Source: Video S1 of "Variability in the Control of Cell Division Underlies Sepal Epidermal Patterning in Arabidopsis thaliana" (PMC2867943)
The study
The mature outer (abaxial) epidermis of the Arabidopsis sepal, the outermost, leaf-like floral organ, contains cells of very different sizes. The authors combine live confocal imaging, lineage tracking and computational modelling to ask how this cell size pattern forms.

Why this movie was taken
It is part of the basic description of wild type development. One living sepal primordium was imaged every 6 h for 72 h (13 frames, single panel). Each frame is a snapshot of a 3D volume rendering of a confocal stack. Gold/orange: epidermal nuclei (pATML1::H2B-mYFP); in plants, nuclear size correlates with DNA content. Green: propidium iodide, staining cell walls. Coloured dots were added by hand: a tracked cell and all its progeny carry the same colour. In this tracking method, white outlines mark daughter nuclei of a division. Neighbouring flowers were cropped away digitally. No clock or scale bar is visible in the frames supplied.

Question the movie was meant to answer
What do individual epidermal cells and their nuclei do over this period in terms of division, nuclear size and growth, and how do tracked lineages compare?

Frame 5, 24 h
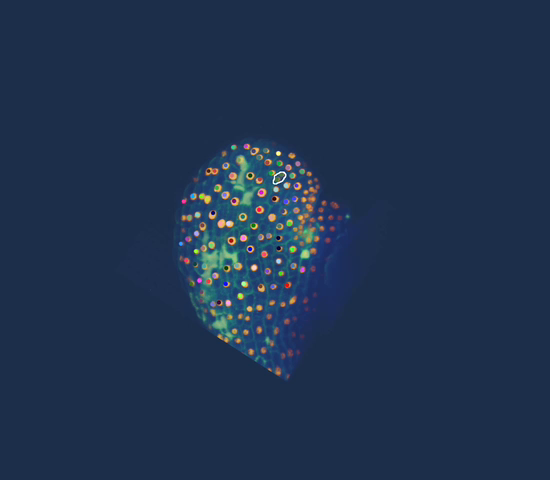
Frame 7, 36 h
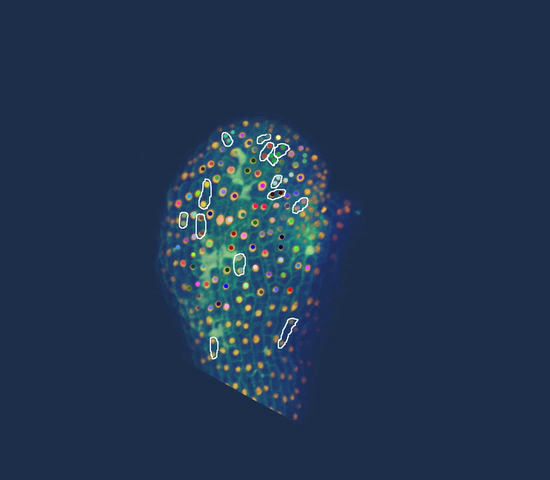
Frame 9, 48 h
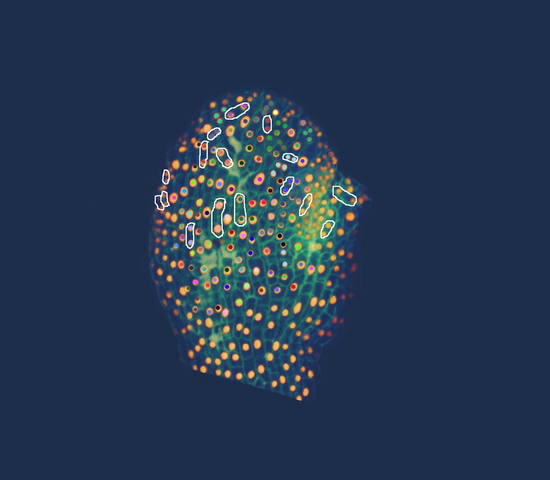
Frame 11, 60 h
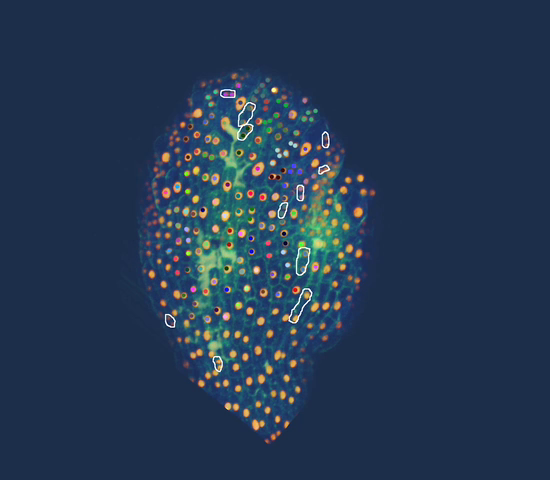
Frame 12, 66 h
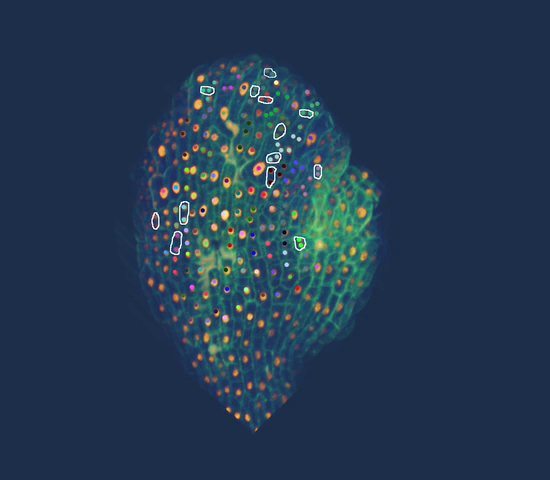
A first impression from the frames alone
Early nuclear size rank does not predict which cell becomes giant. Seen: at 24-42 h the pink-tracked nucleus and the one beside it are among the most conspicuous large nuclei, yet both divide by 48 h. The magenta-tracked nucleus does not stand out at 24 h, then enlarges from about 36 to 60 h and never divides. Inference: a cell may linger long in a large G2-like state before choosing mitosis or endoreduplication, so the decision may come late and not follow directly from early size. Nuclear size only estimates DNA content.

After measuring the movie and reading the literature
Similar early sepal nuclei meet different fates
In one growing sepal, several of the largest nuclei at one day belonged to cells that later divided, yet the first reader's main contrast was misread: the future giant nucleus was already large, the pink cell's touching neighbour never divides, and early size may carry some information about fate.

Giant cells of the sepal arise when an epidermal cell stops dividing and copies its DNA without mitosis. The first reader proposed that early nuclear size does not tell which cell will do so, because a large pink-tracked nucleus and its neighbour divided while an unremarkable magenta-tracked one became giant.

The evidence against comes first. Magenta was not unremarkable: at 24 h its area was 69, 63 or 58 px2 at three mask thresholds, against 66, 61 and 57 for pink. The nucleus touching pink does not divide; it lies between the pink daughters at 48 h, enlarges, and is arrowed as a giant cell by the authors. The other outline at 48 h is a teal pair some 20 px away. And across the face, future giants tended to be larger at 18 h (AUC 0.73-0.81, p=0.02 at two of three thresholds), less clearly at 24 h (0.63-0.77, not significant). The same measure at 60 h gives 0.95. The title claim is therefore not kept.

What is kept is narrower. In this sepal, 5 of the 8 largest usable nuclei at 24 h belonged to cells that later divided. One size-matched pair, pink and magenta, took opposite fates, and so did one touching pair, pink and lavender, where the smaller became giant. Size overlaps between fates and gives at most a weak forecast.

Pink stays undivided for at least 42 h and reaches 89-108 px2 before dividing. Its daughters are ordinary in size, so a long G2 seems likelier than endoreduplication followed by division, but DNA content was not measured. Video S3 has two large nuclei that divide late, copper-rose at 66 h and bright green at 78 h. A size statistic failed there, because touching nuclei merged, and copper-rose ranked only 7th of 12 usable masks at 24 h.

The point is already published. The Fig. 2C legend says the red giant and brown small-cell progenitors of this movie were equivalent in size and appearance; the text sorts early nuclei into 2C and 4C classes and models the choice as random. Fig. 3I includes long cycles like pink's. The nearest later paper, PMC5333958, found that ATML1 peaks in 4C nuclei predict fate with AUC 0.80-0.84 and peaks in 2C do not.

That the decision comes late is untested: early but invisible commitment would look the same. It would need DNA content from the 3D stacks and a commitment marker. I score this low: a partly misread case of a published result.

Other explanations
1) Early size does forecast fate in part (about 60%, compatible with the main explanation): for, AUC 0.73-0.81 at 18 h, p=0.02 at two of three thresholds, and violet, purple and magenta among the eight largest at 24 h; against, 0.63-0.77 and not significant at 24 h, unfiltered and radial measures near or below 0.6, one sepal, 7-8 giants, several comparisons.
2) Pink began to endoreduplicate and then divided, the exception reported for Video S3 (about 15%): for, 89-108 px2 at 42 h, like magenta; against, ordinary daughters at 54 h, whereas the copper-rose daughters measure 216-232 px2 at 66 h, close to giant nuclei of that movie at 66 h (240-248). Radial fits in S3 are noisy.
3) Artefact makes pink and magenta look equal (about 15%): for, painted dots, 2D rendered snapshots, a 17% difference by the radial measure; against, three thresholds agree within about 8% and the 60 h control works.

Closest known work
PMC2867943 (source, opened): same movie and same conclusion that equal-looking cells diverge; models the choice as random; no size-prediction statistic seen.
PMC5333958 (Meyer 2017, eLife; opened in passages), nearest: same organ, live tracking, nuclear area as ploidy proxy, ROC analysis; ATML1 peaks in 4C predict fate (AUC 0.80-0.84), in 2C do not (0.37-0.54). Left as new here: only a rough 2D size-versus-fate AUC in one sepal; no new biology.
PMC12599956 (Clark 2025; opened in passages): stochastic cell-autonomous model with an LGO threshold in G2; no size test seen.
PMC10761098 (SCL28-SMR and G2 progression; search abstract only, not opened).

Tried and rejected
'Magenta starts unremarkable': rejected. 'The touching neighbour divides': rejected. My first wording that early size is at best a weak guide by one threshold (p=0.06) was rechecked: two of three thresholds give p=0.02 at 18 h, so the no-prediction title is not kept. Pink as an 8C divider: not favoured, not excluded. Unfiltered hull areas contain merged nuclei; radial AUCs have failed fits; both are reported but not relied on. Video S3 hull masks failed on touching nuclei. Fates were read by hand from outlines and dots, giants from Fig. 2 arrows; frames 1-3 are oblique and were not measured; hot pink, merged yellow/lime and some edge nuclei were left out of the filtered test.

